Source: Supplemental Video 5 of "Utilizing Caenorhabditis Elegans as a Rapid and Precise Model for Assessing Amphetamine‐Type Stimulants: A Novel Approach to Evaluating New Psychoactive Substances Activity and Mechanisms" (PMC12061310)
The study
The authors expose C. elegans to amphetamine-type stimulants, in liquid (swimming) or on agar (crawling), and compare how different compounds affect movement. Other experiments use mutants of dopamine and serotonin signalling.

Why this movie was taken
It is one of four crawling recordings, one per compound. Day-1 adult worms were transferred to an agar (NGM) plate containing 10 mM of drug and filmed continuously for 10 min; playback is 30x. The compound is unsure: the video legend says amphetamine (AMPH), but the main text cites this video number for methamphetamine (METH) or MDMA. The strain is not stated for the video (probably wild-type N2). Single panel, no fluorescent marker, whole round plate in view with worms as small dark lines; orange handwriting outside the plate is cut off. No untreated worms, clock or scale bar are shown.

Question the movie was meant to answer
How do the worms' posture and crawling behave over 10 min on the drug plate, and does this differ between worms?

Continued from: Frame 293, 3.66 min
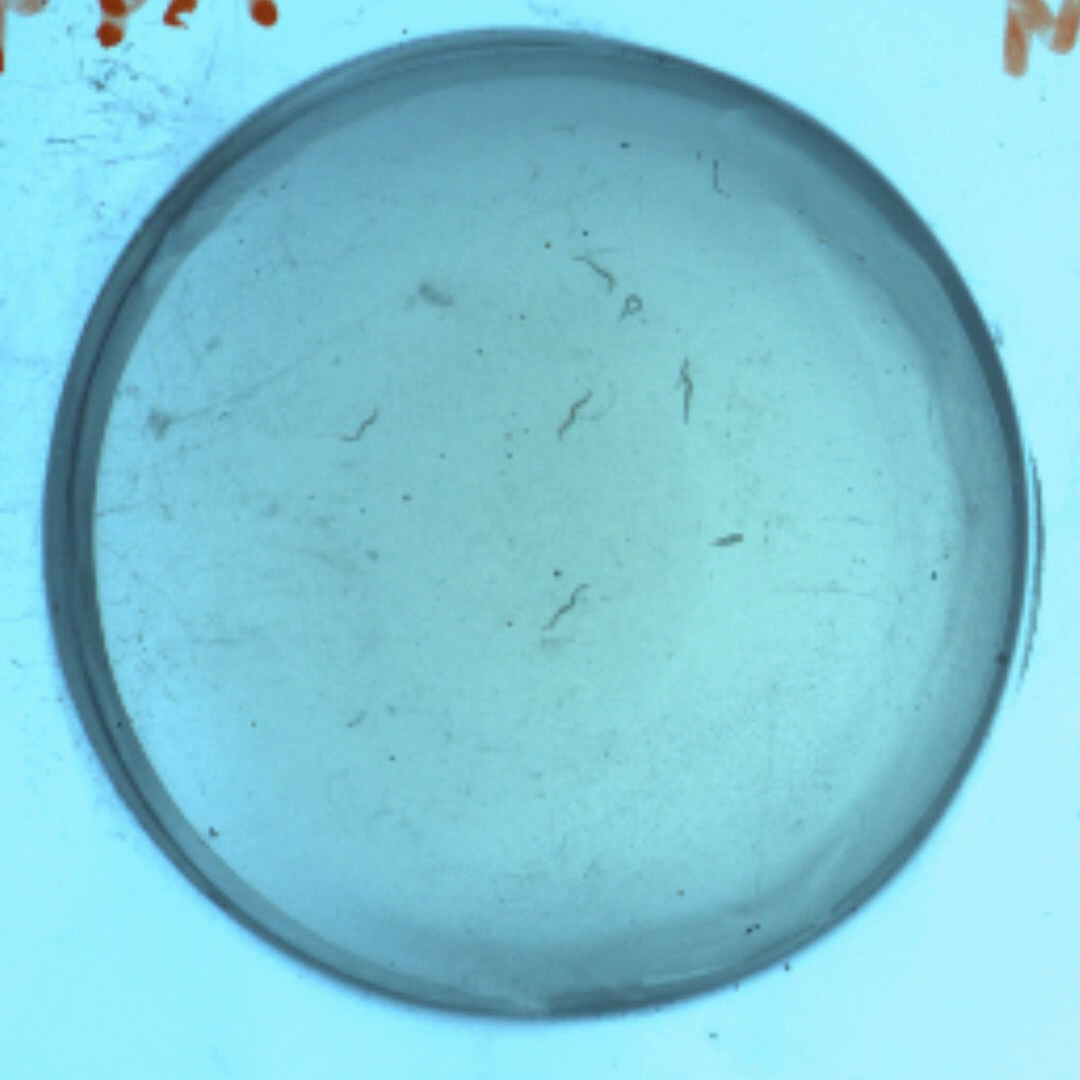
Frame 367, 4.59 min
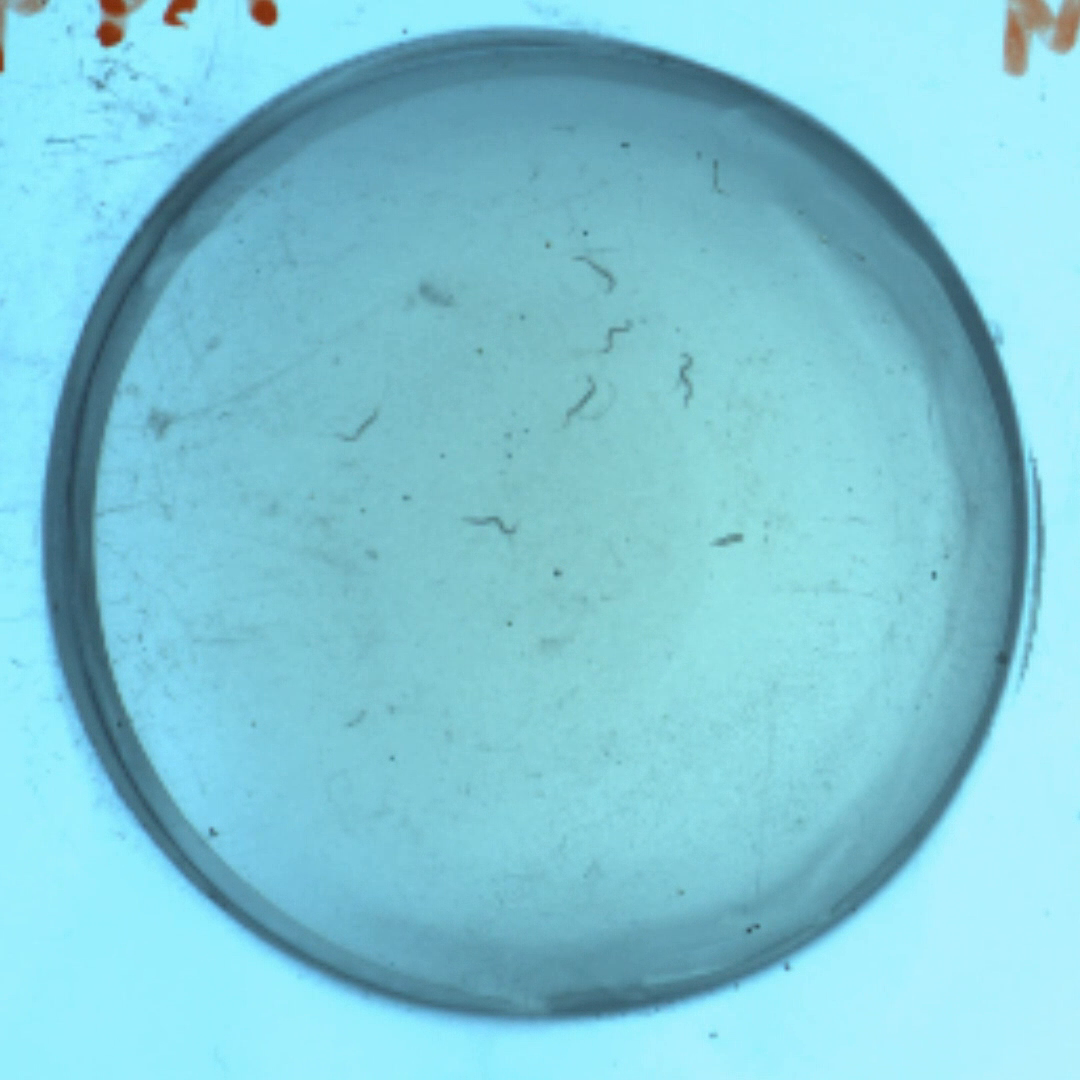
The newest worm folds, turns and runs, the most complete escape-like sequence so far. Within about 1.5 s it goes from extended to a closed fold, opens into a C by 3.71 min facing a new way, then crawls about two body lengths by roughly 3.85 min on alternating bends. In other work omega turns redirect crawling in this way after touch, and drug entry has barely begun. From 3.86 to 4.09 min it backs up along the same axis by about 0.6 body length, probably a reversal, and sharpens the bend at one end. Then it holds that posture.

The compact-S worm opens its loop into an arch, hooks the opposite end near 4.1 min, loops the first end again at about 4.3 to 4.4 min, then extends into alternating bends. It reorients and moves about half a body length. Deep bending thus switches between its ends, so its circuit can redistribute activity, though still with poor propulsion.

The worm nearest the spindle sharpens into a zigzag after 4.44 min, so its quiet posture was a pause. The central worm creeps about a quarter of a body length as its bends flatten, and the other two stay in place with slightly smoother bodies. Activity persists in bouts, with stalling common; drug action and post-handling pauses both remain possible.

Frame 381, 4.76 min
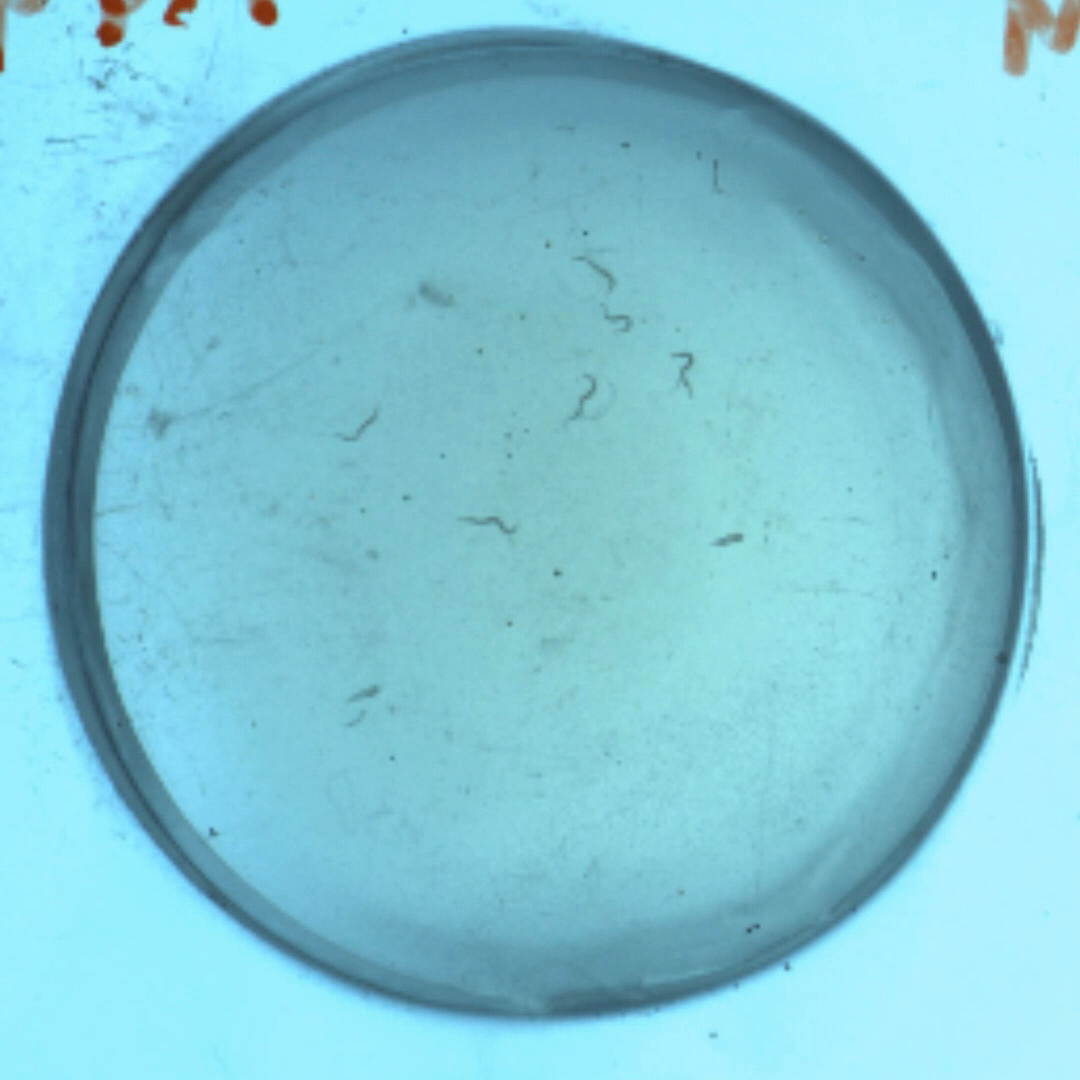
Three worms in the main group deepen their bends over these 10 s while staying in place, so their muscles work but the bending still does not become travel. The middle one, probably the former compact-S worm, goes from open alternating bends to a hook by 4.65 min, then to a tight, shortened S, drawing its trailing end in. The worm nearest the first spindle turns one end into a sharp hook, and a third curls one end further. The other three barely change. The folding starts soon after the pick passes overhead, but well away from the worms, so spontaneous bouts are as likely as a response to vibration.

A second spindle appears between 4.74 and 4.76 min, far from the group, just after the pick is seen with a similarly thick tip. This supports spindles being carried in by the wire and weakens my leaning toward plain debris: each is probably a clump of bacteria, perhaps holding a worm, or a folded worm. No worm has emerged from either.

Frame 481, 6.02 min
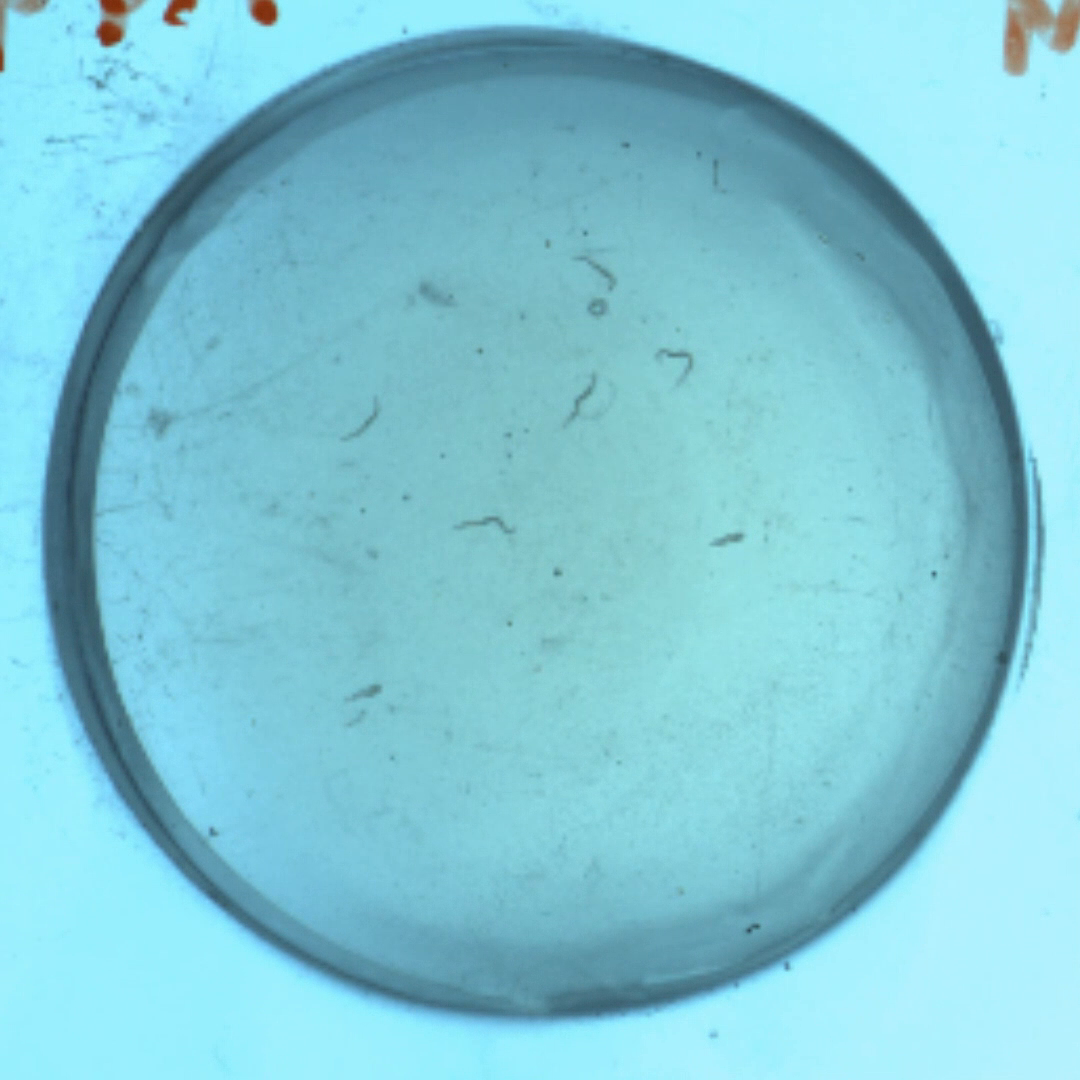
The former compact-S worm now coils its whole body: it unfolds into an extended shape by 5.2 min, curls one end into a loop by 5.36 min, opens almost straight again at 5.46 min, then winds into a nearly closed ring within about 6 s. The ring lasts from about 5.56 to 6.02 min, far longer than an ordinary omega turn in other work. Muscles along one side probably stay more active than their opposites, as could happen if motor-neuron excitation outweighs cross-inhibition, although passive holding is possible. Its earlier loops opened again, so this may be reversible.

This coil is not shared. The worm nearest the first spindle opens its sharp hook into a right-angled arch and begins to curl the free end by 5.9 min, while the third in the group nearly straightens, then bends again by 5.80 min. The newest worm hooks and releases one end twice. Even the isolated second worm changes: between about 5.5 and 6.0 min its S becomes a shallow arc with one end turned, so its stillness was not complete paralysis. All still recruit muscle but barely travel. With all worms on drug for over two minutes, recent handling explains the poor crawling less well, favouring a drug effect. Neither spindle travels, which again leans toward clumps rather than folded worms.

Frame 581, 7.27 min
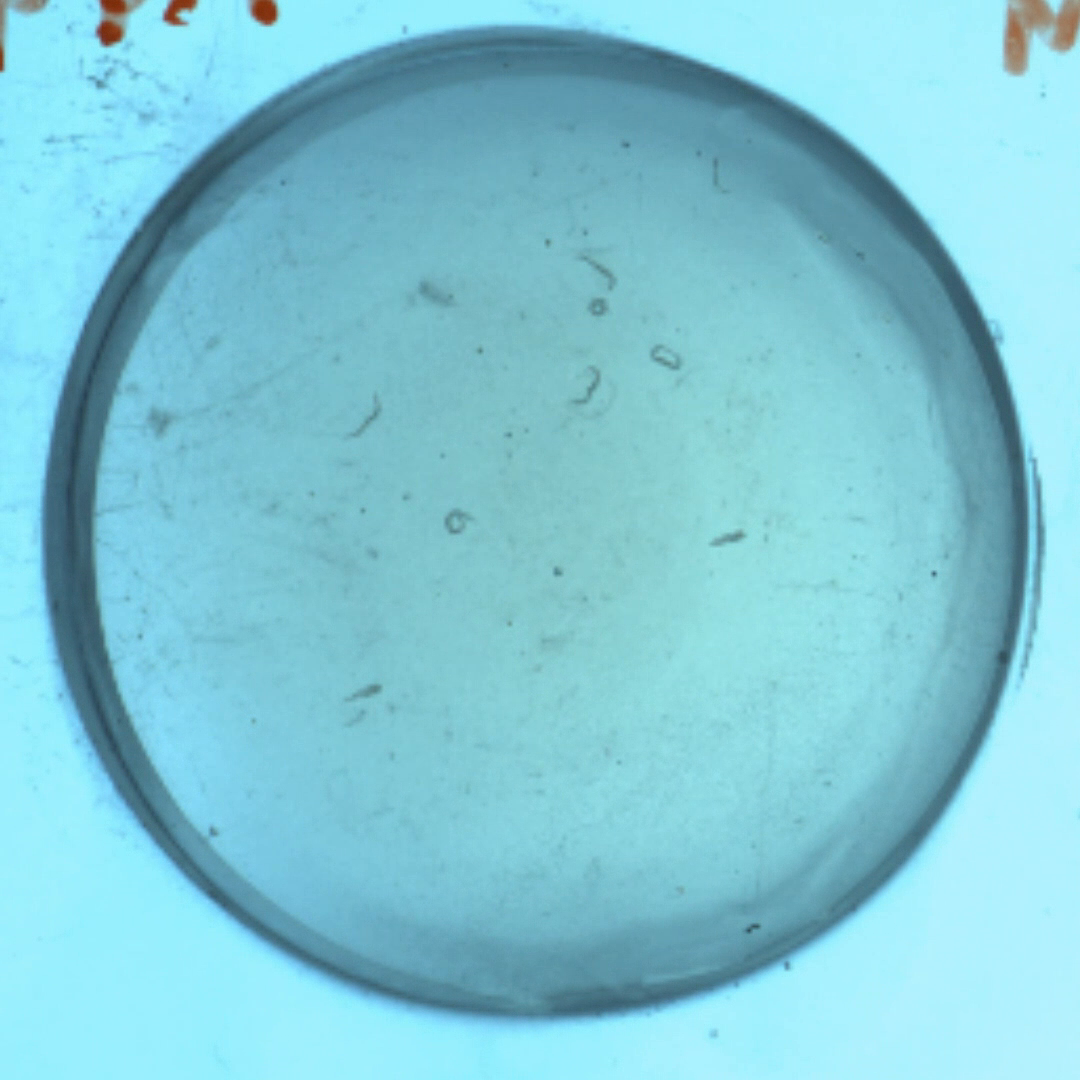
Coiling is no longer confined to one worm. The former compact-S worm keeps its ring without visible change, now for about 100 s since 5.60 min, while the worm that had arched nearby keeps its arch with a curled free end, relaxing and re-curling that end near 6.8 min. From about 6.94 min the curl deepens and draws in the rest of the body, folding it into a closed oval by 7.27 min. The worm below the group also ends as a small ring with one end protruding. These last two coils are new, so they could still be brief turns.

That lower worm is the most active: it hooks, extends roughly at right angles to its earlier axis, makes alternating bends, then coils, ending only about half a body length away. Its motor circuit can still alternate sides but does not sustain forward propulsion. A group neighbour repeatedly hooks and partly reopens, while the remaining two barely change.

Spread of coiling with no pick in view strengthens a shared drug effect, perhaps weakened cross-inhibition letting one side dominate, though without untreated worms this remains a guess.

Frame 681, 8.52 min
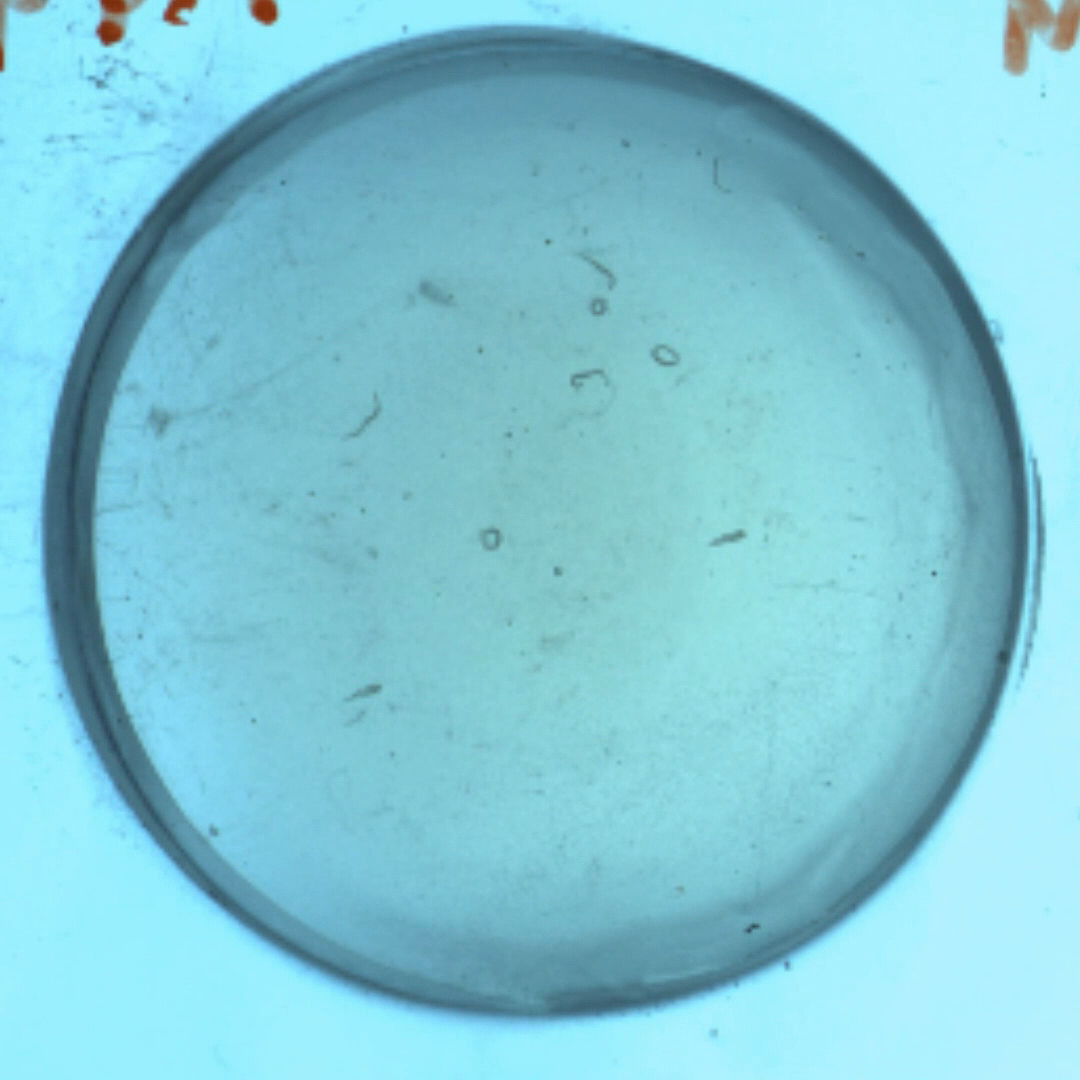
Coiling now recurs in cycles in some worms and is sustained in others. The lower worm opens its ring by 7.48 min into alternating bends, curls one end into an open loop from about 7.7 min, then releases it near 8.2 min, loops the other end and winds into a ring by 8.42 min, only a little over half a body length away. The group neighbour also extends, then closes into a ring from about 7.7 to 8.2 min, opens, coils tightly again near 8.4 min, and reopens into an angular hook without travelling. Their circuits can thus switch back to opposed dorsal and ventral contraction, but one side soon dominates again, which fits unstable cross-inhibition better than locked muscle.

The worm that closed into an oval at 7.27 min only rounds slightly, so of the two new coils I thought might be brief turns, only the lower worm's was. The former compact-S worm keeps its ring, now for nearly three minutes, by active tone or passive rest. The remaining two hardly change.

Dopamine need not be the whole cause: in other work, amphetamine also opens the amine-gated chloride channel LGC-55, found in neck muscle, head motor neurons and the AVB neurons that drive forward crawling (expression, PMC4562599).

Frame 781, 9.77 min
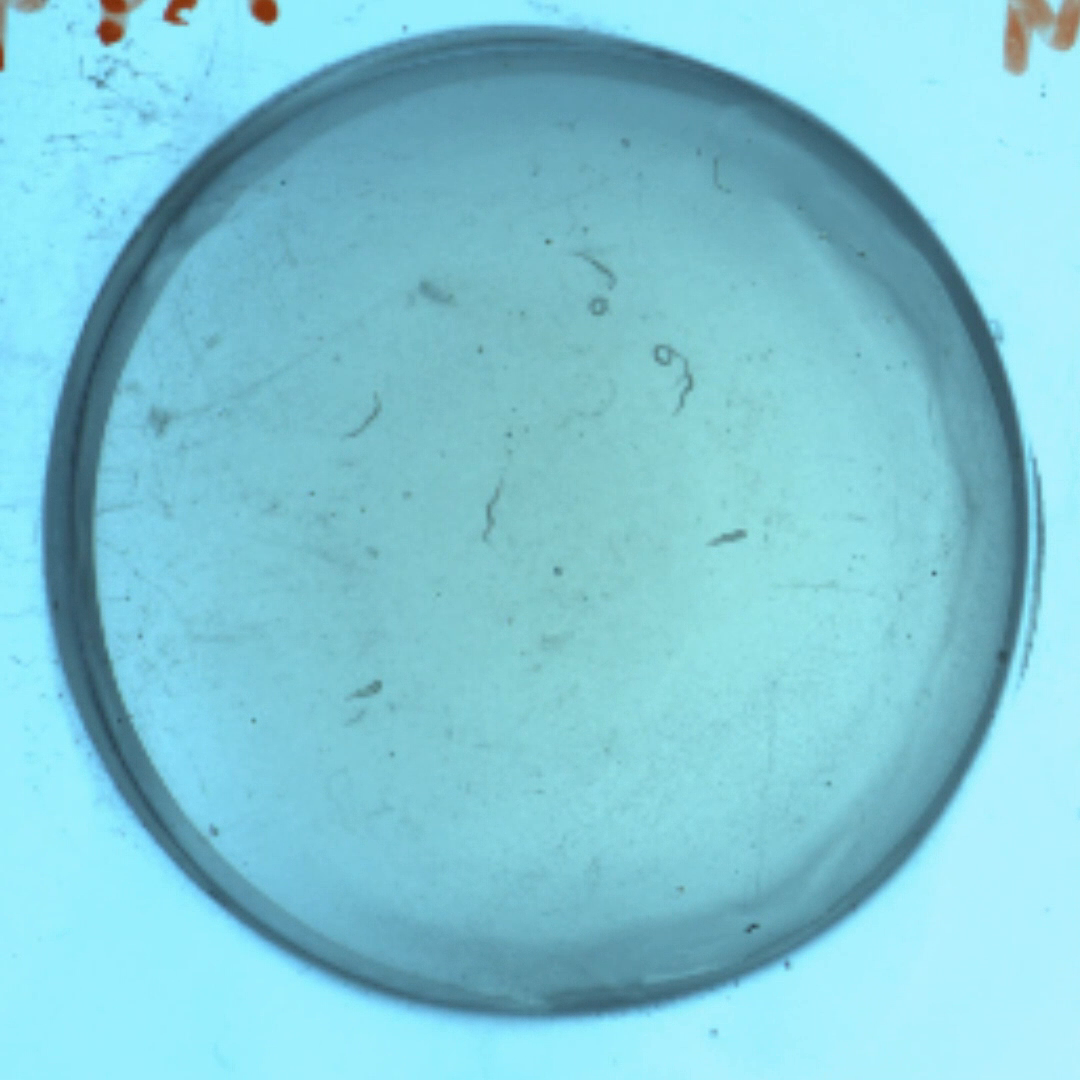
The most sustained late crawl comes from the group neighbour that had been hooking and coiling, so several minutes on the drug have not abolished propulsion. It extends into alternating bends by 8.93 min, curls its rear end into a small loop near 9.03 min and releases it, then between 9.15 and 9.36 min travels about one and a half body lengths to the oval worm and moves beyond it by 9.77 min, with no pick in view. Its motor circuit can still produce a bout of travelling bends. The oval persists through the contact, unless the two exchanged shapes while overlapping, so being touched apparently did not trigger an escape.

The lower worm opens, loops one end and holds a ring again from about 9.0 to 9.15 min, then extends by 9.3 min with almost no travel. Only two rings remain, so coiling did not simply spread with exposure as I implied.

The former compact-S worm stays coiled, now over four minutes, and the other two barely change. These differences favour unstable motor control over uniform paralysis, but without untreated worms drug causation remains unproven.

